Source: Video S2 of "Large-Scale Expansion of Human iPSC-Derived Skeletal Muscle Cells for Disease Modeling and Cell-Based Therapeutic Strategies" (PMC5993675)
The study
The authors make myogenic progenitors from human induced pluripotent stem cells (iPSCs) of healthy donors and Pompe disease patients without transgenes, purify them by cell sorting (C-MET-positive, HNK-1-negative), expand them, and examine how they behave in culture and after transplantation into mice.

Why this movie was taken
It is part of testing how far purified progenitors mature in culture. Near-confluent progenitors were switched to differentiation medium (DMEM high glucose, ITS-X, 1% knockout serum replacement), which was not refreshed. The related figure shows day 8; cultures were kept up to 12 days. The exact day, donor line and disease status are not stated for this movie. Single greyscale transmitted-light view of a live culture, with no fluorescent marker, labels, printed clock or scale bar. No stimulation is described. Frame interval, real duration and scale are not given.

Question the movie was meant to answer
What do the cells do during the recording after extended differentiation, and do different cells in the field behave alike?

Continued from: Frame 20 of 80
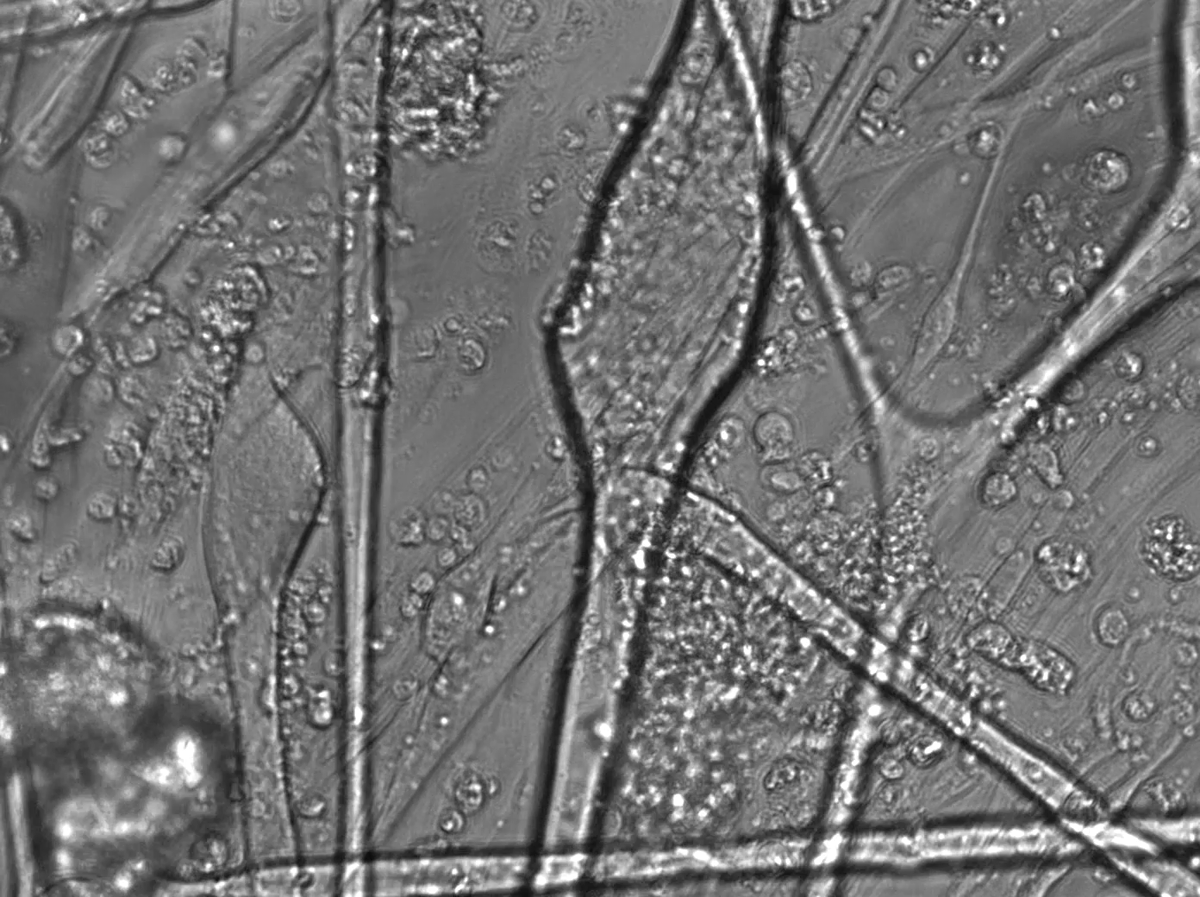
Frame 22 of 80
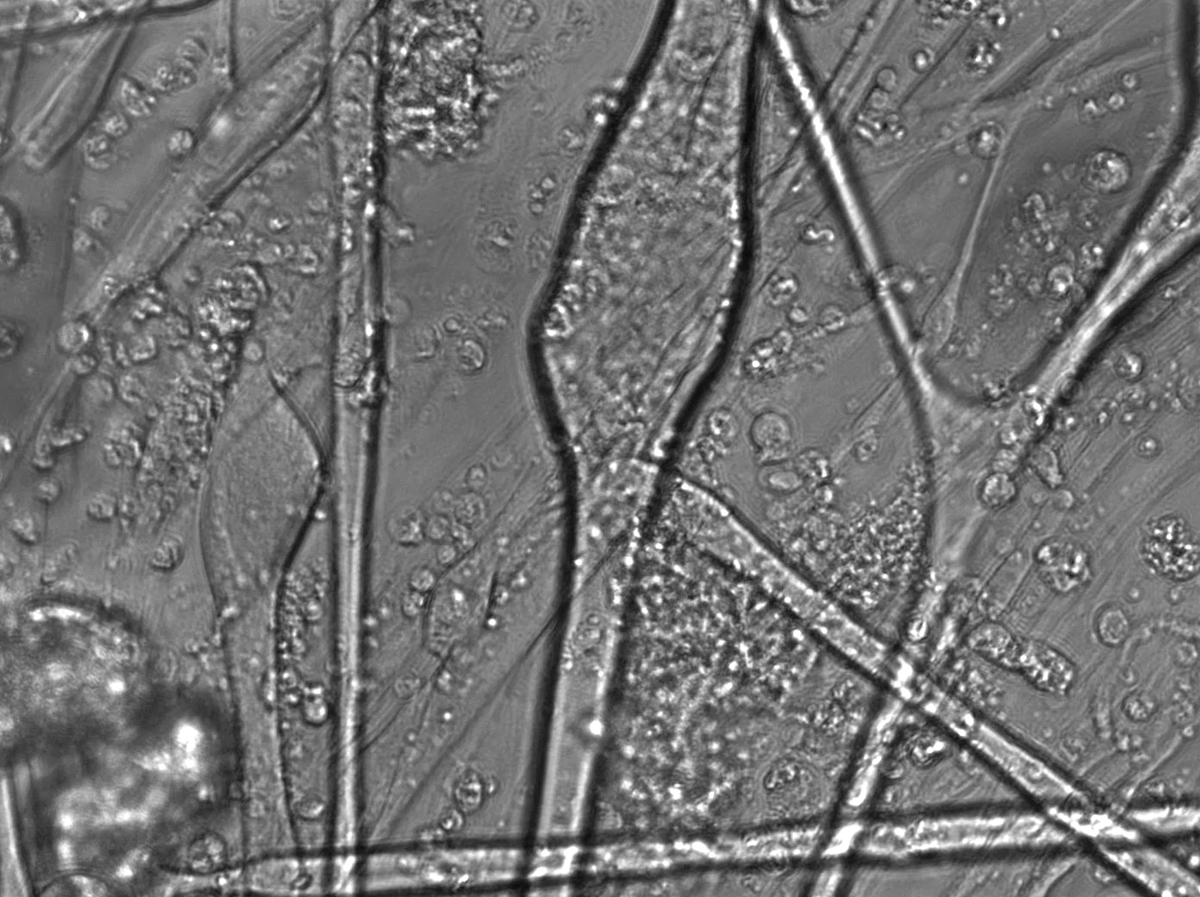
The branched myotube drives this third recorded contraction further, again pulling fastest early. Its junction first moves strongly toward the fork while the fork holds nearly still, so the thick arm itself shortens. Over the next frame the junction advances only a little and the fork retreats outward, so further shortening is no longer clear. Myosin in the arm has probably neared its peak, with limbs beyond the fork now pulling or recoiling. The upper branch slides along the broad tube's edge until their crossing nearly leaves the field, while the trunk slides down the nearly still oblique tube.

The broad and narrow longitudinal tubes barely move at first, then shift away from the branched tube while it is still contracted. That delayed, opposite movement has now followed three contractions, so separate contractile activity, or recoil through shared attachments, follows a reproducible order. The broad tube shifts sideways with little narrowing, so its own shortening remains unproven. The out-of-focus clump moves modestly during the early pull, then stops, probably tugged through a shared attachment this time.

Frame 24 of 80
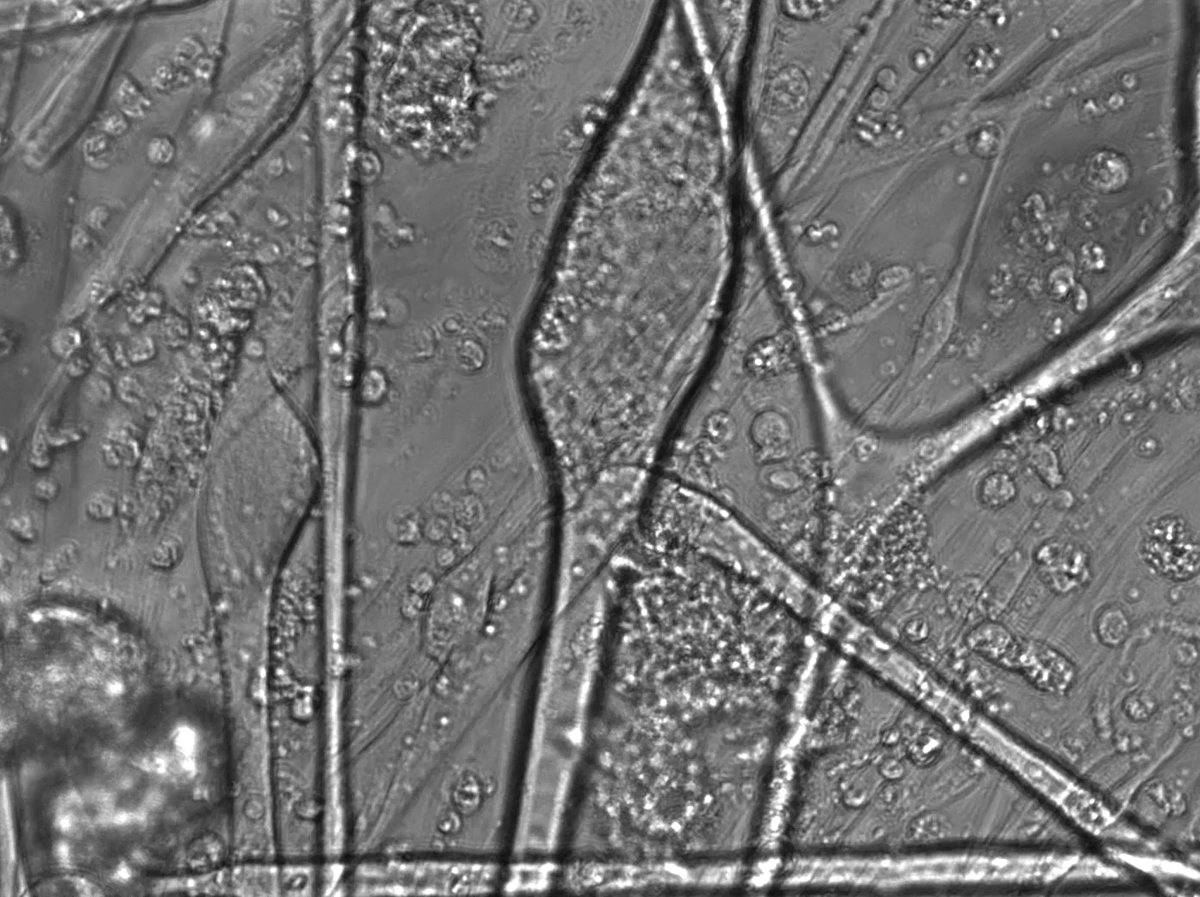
The branched myotube now relaxes from its third recorded contraction. Its junction recoils away from the thick arm in both frame intervals, a little further in the first, while the arm lengthens and bows and the fork at its far end moves to the edge of view. Fading myosin force would let the stretched branches and anchors pull it back; calcium reuptake is probable but unmeasured. The trunk sweeps back over granular material that stays on the substrate, and its crossing climbs the nearly still oblique tube. The upper branch slides back across the broad tube, again arguing against fusion there.

The broad and narrow longitudinal tubes continue in the direction they took before this reversal, so the recoil did not start their motion, though shared attachments may now add to it. The broad tube's stalk shifts more than its shoulder, without clear bunching, which favours swinging over its own shortening. The transverse tube swings down at its end nearer the trunk, and the out-of-focus clump barely moves.

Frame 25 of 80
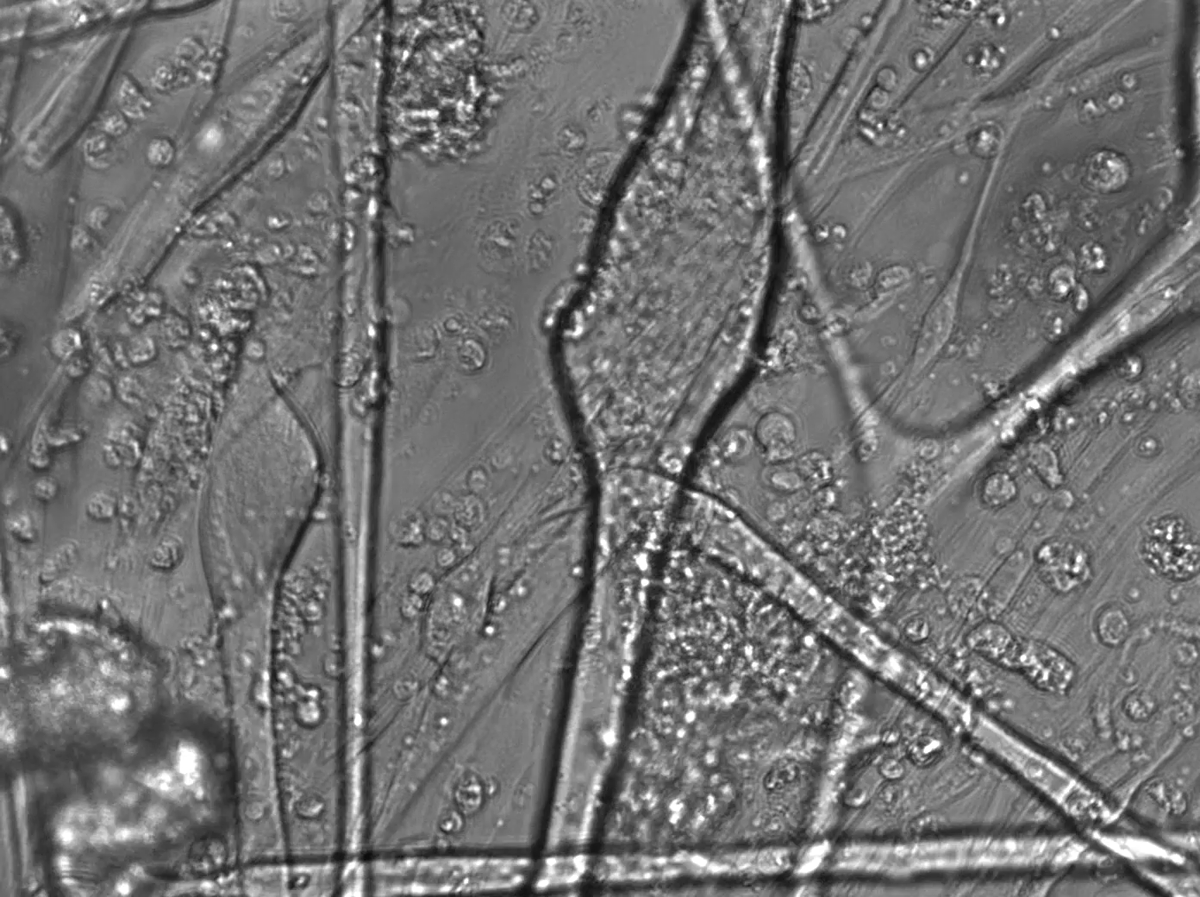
The branched myotube contracts a fourth time, only five frames after the previous onset, where the last gap was seven. It was still recoiling a frame ago, so it has skipped the rest it took in earlier cycles. Its membrane has probably been depolarised again soon after recovery, making the rhythm irregular rather than clock-like. The junction moves toward the thick arm and smears, caught early in its pull, while the trunk slides down the nearly still oblique tube. The fork's limb, at the edge of view, moves only slightly inward so far, so the arm's own shortening is likely but less directly shown.

The broad and narrow longitudinal tubes reverse their outward drift and jump the same way within this single interval, and the transverse tube swings up near the trunk. The broad tube shifts further than the branched tube's upper branch, and its shoulder folds into a granule-filled pucker. Being towed by the branched tube explains this poorly; it is probably contracting itself or being pulled from beyond the field. A granule in its stalk moves almost purely sideways, so the stalk may be swinging with the rest. Their joint early beat strengthens the case for coupling, mechanical or electrical. The out-of-focus clump shifts only slightly.

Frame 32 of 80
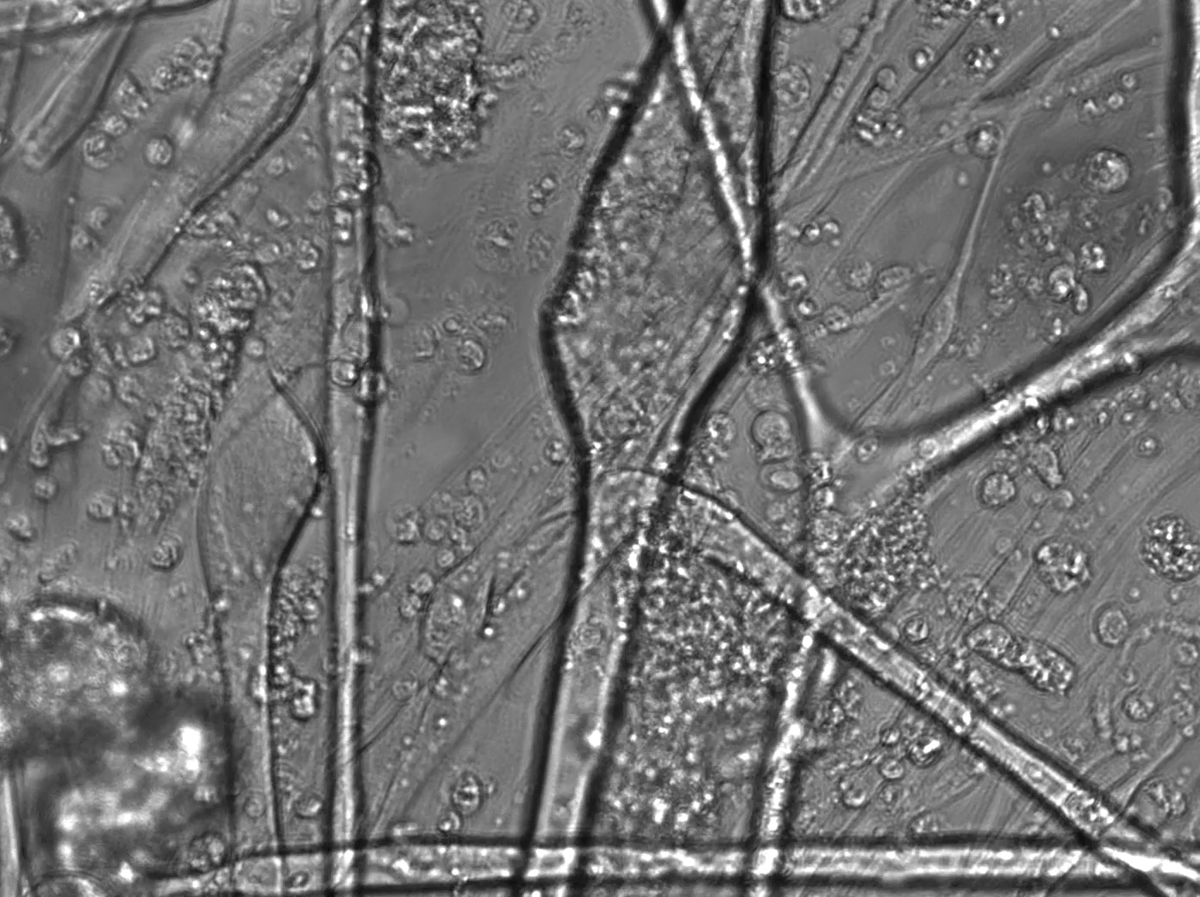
The branched myotube completes its fourth recorded contraction and relaxes to near rest, but its neighbours contract again without it. Its junction moves well toward the thick arm at first, then only a little, as if force is nearing its peak. As it does so, the fork's limb edges further into view, so the arm's ends converge and this beat also looks like real arm shortening. Most of the recoil then comes within two frame intervals and tapers, while the trunk slides back along the nearly still oblique tube.

As that recoil begins, the broad tube, which had started to drift back, jumps forward a second time and holds. The narrow tube follows about one frame later, and the transverse tube arches upward where it passes beneath them while its end near the trunk drops. The branched tube is moving the opposite way, so it cannot be towing them. A separate contraction, in the broad tube or in muscle beyond the field that shares its anchors, is the likely source, and the neighbours' late outward shift is recovery from it. Beats are therefore usually shared but need not be: two sources of force in this field can fire apart. Vesicles on the substrate stay put, ruling out drift.

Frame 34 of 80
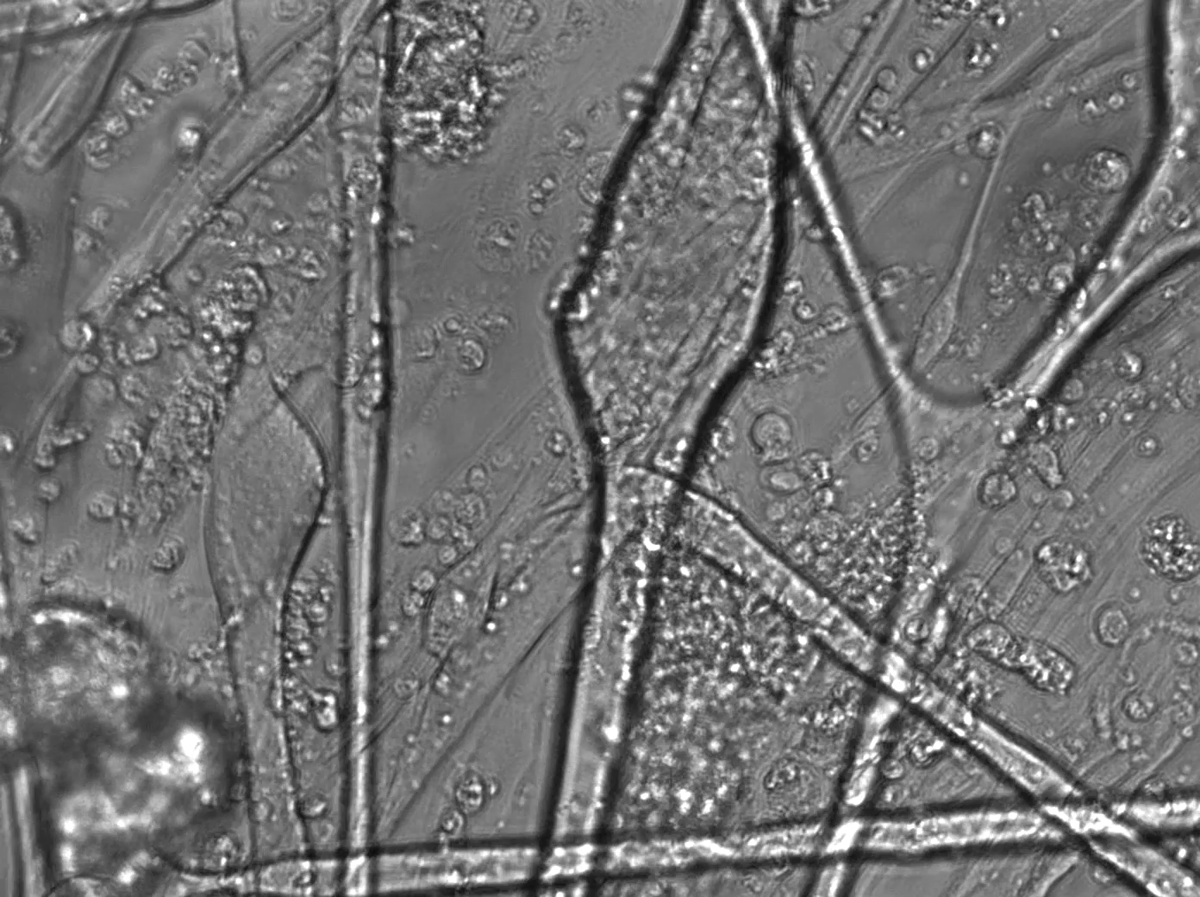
The branched myotube fires a fifth recorded contraction, and this one is caught early enough to show which parts move first. In the first interval its junction jumps toward the thick arm while the fork at the arm's far end stays nearly still; the junction, upper branch and trunk smear with speed. In the second, the junction advances about as far again and the fork moves inward. Both ends have converged, strong evidence that myosin is shortening the arm itself.

The neighbours do not simply follow. In the first interval the broad tube makes most of its shift at the shoulder and upper end, and well over half at the stalk, when the branched tube has covered less than half of its own. The narrow tube and the transverse tube's trunk end make most of their move in the second interval, as if carried. That order fits a broad tube that contracts itself, or is pulled from beyond the field, slightly ahead of the branched tube, with force then spreading through contacts. The trunk slides down the nearly still oblique tube, and the out-of-focus clump barely responds. Successive onsets now lie seven, five and eight frames apart, so activity is repetitive but irregular, as spontaneous firing might be.

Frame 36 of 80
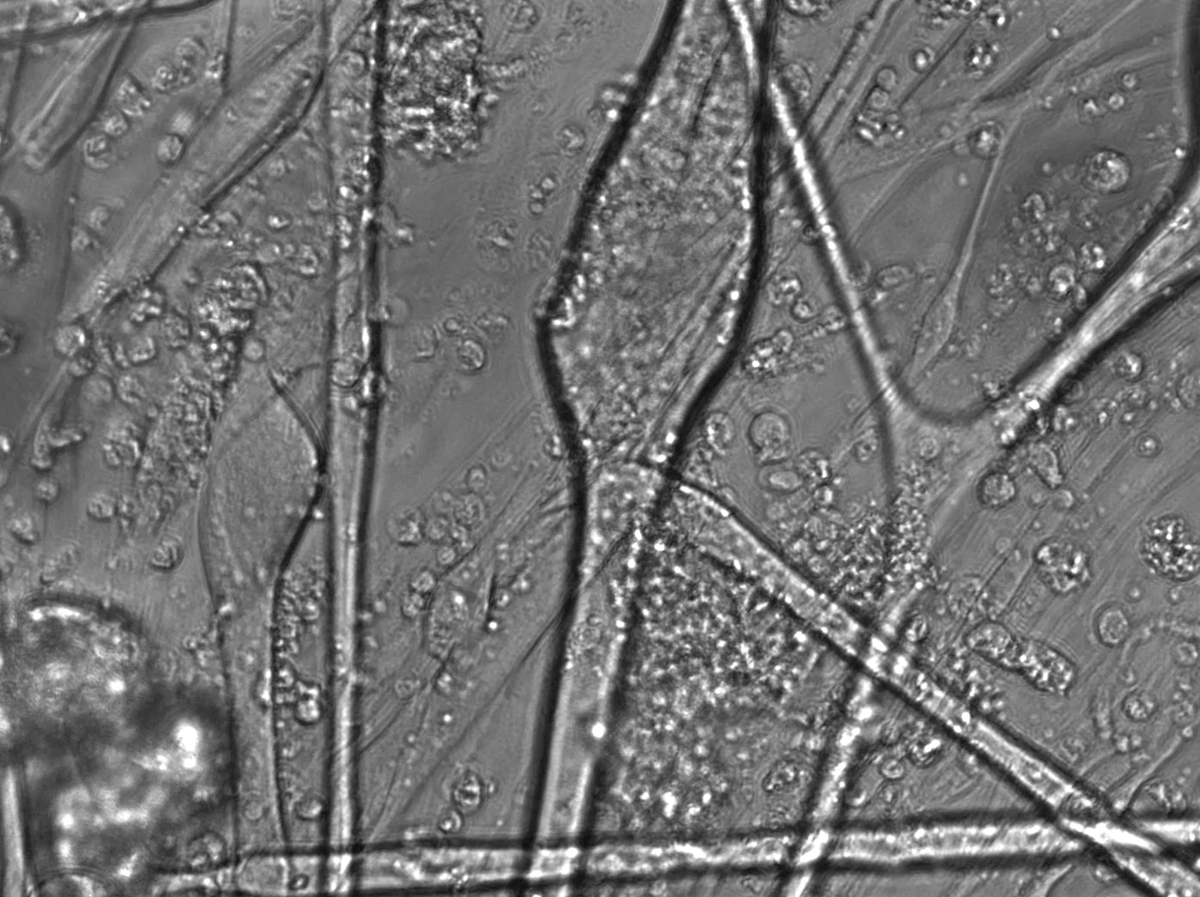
The branched myotube passes its fifth contraction peak and begins relaxing. In the first interval its junction still advances while the fork at the arm's far end retreats, so this last advance need not mean further shortening of the arm; limbs beyond the fork may be pulling, or the arm may simply be carried outward. The junction then recoils sharply past where it began this interval, sweeping the trunk back across the stationary granular patch and up the nearly still oblique tube. Fading myosin force plus elastic pull from branches and anchors would explain this.

The broad and narrow longitudinal tubes already edge outward before the junction reverses, then shift further as it recoils, so that recoil cannot have started their movement. This is the usual order again, and it fits the broad tube's earlier start: it began this beat ahead and is letting go ahead. The broad tube's shoulder and stalk granule again draw slightly closer, possibly its own shortening, but tilting remains possible. The transverse tube swings down, and the out-of-focus clump barely moves.

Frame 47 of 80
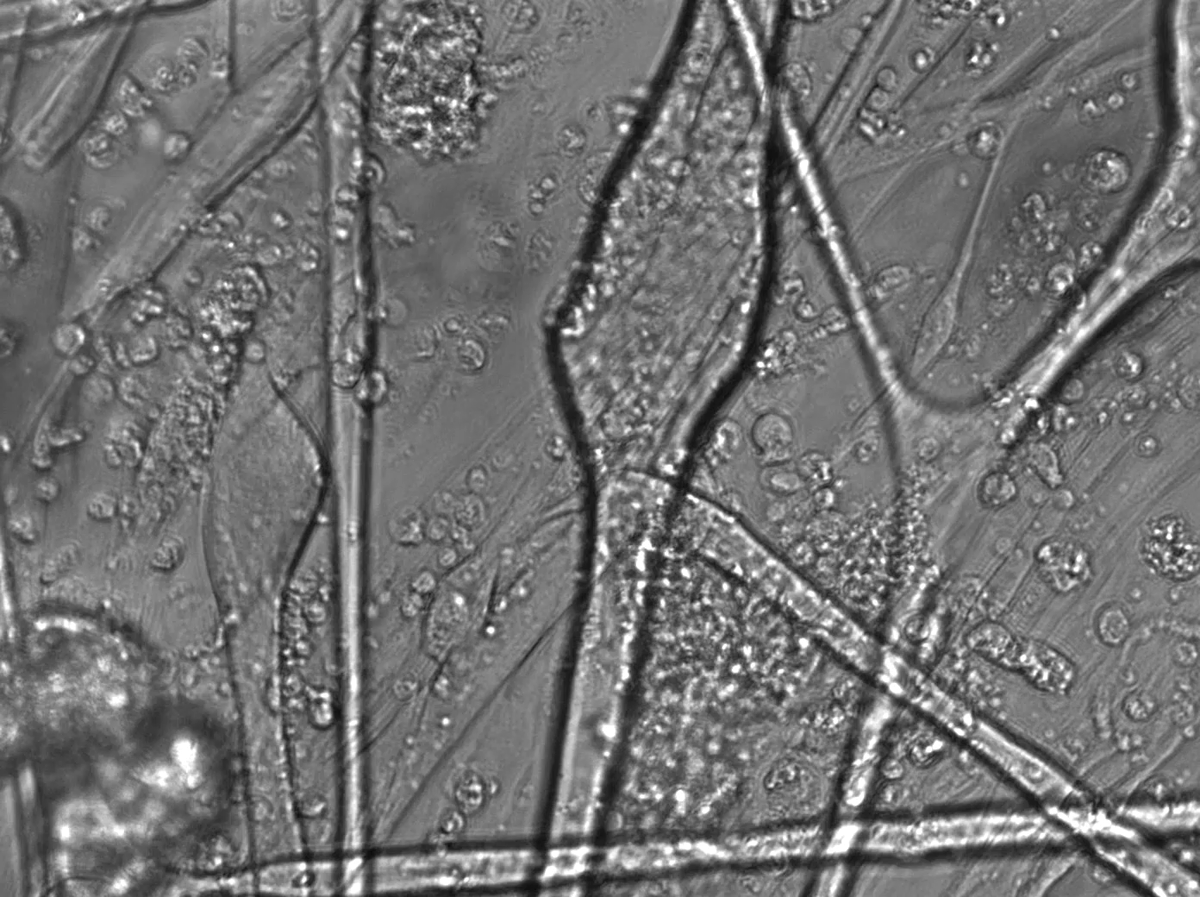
The branched myotube finishes relaxing, stays quiet, then fires a sixth recorded contraction. Most of its recoil comes early and tapers off, leaving the thick arm slack and bowed for several frames. The junction then moves sharply toward that arm as the fork at its far end comes inward, so the ends converge and the arm itself is again shortening. The fork also sweeps far along its upper limb, so that limb is probably pulling as well. This onset comes 14 frames after the last, the longest gap so far, which suits irregular spontaneous depolarisation better than a fixed pacemaker, though voltage is not measured.

The pause is informative about the neighbours: while the branched tube rests, the broad, narrow and transverse tubes also hold nearly still, and all shift again with its new beat. None twitches alone here, which favours coupling or a shared trigger, although the extra pulse during the fourth beat shows that this coupling can fail. In the new beat the broad tube's upper bead and stalk granule draw about 3% closer and its shoulder puckers, which towing alone explains poorly; it is probably shortening too, though tilting could mimic some of this. The trunk slides down the nearly still oblique tube, and the out-of-focus clump shifts only modestly.

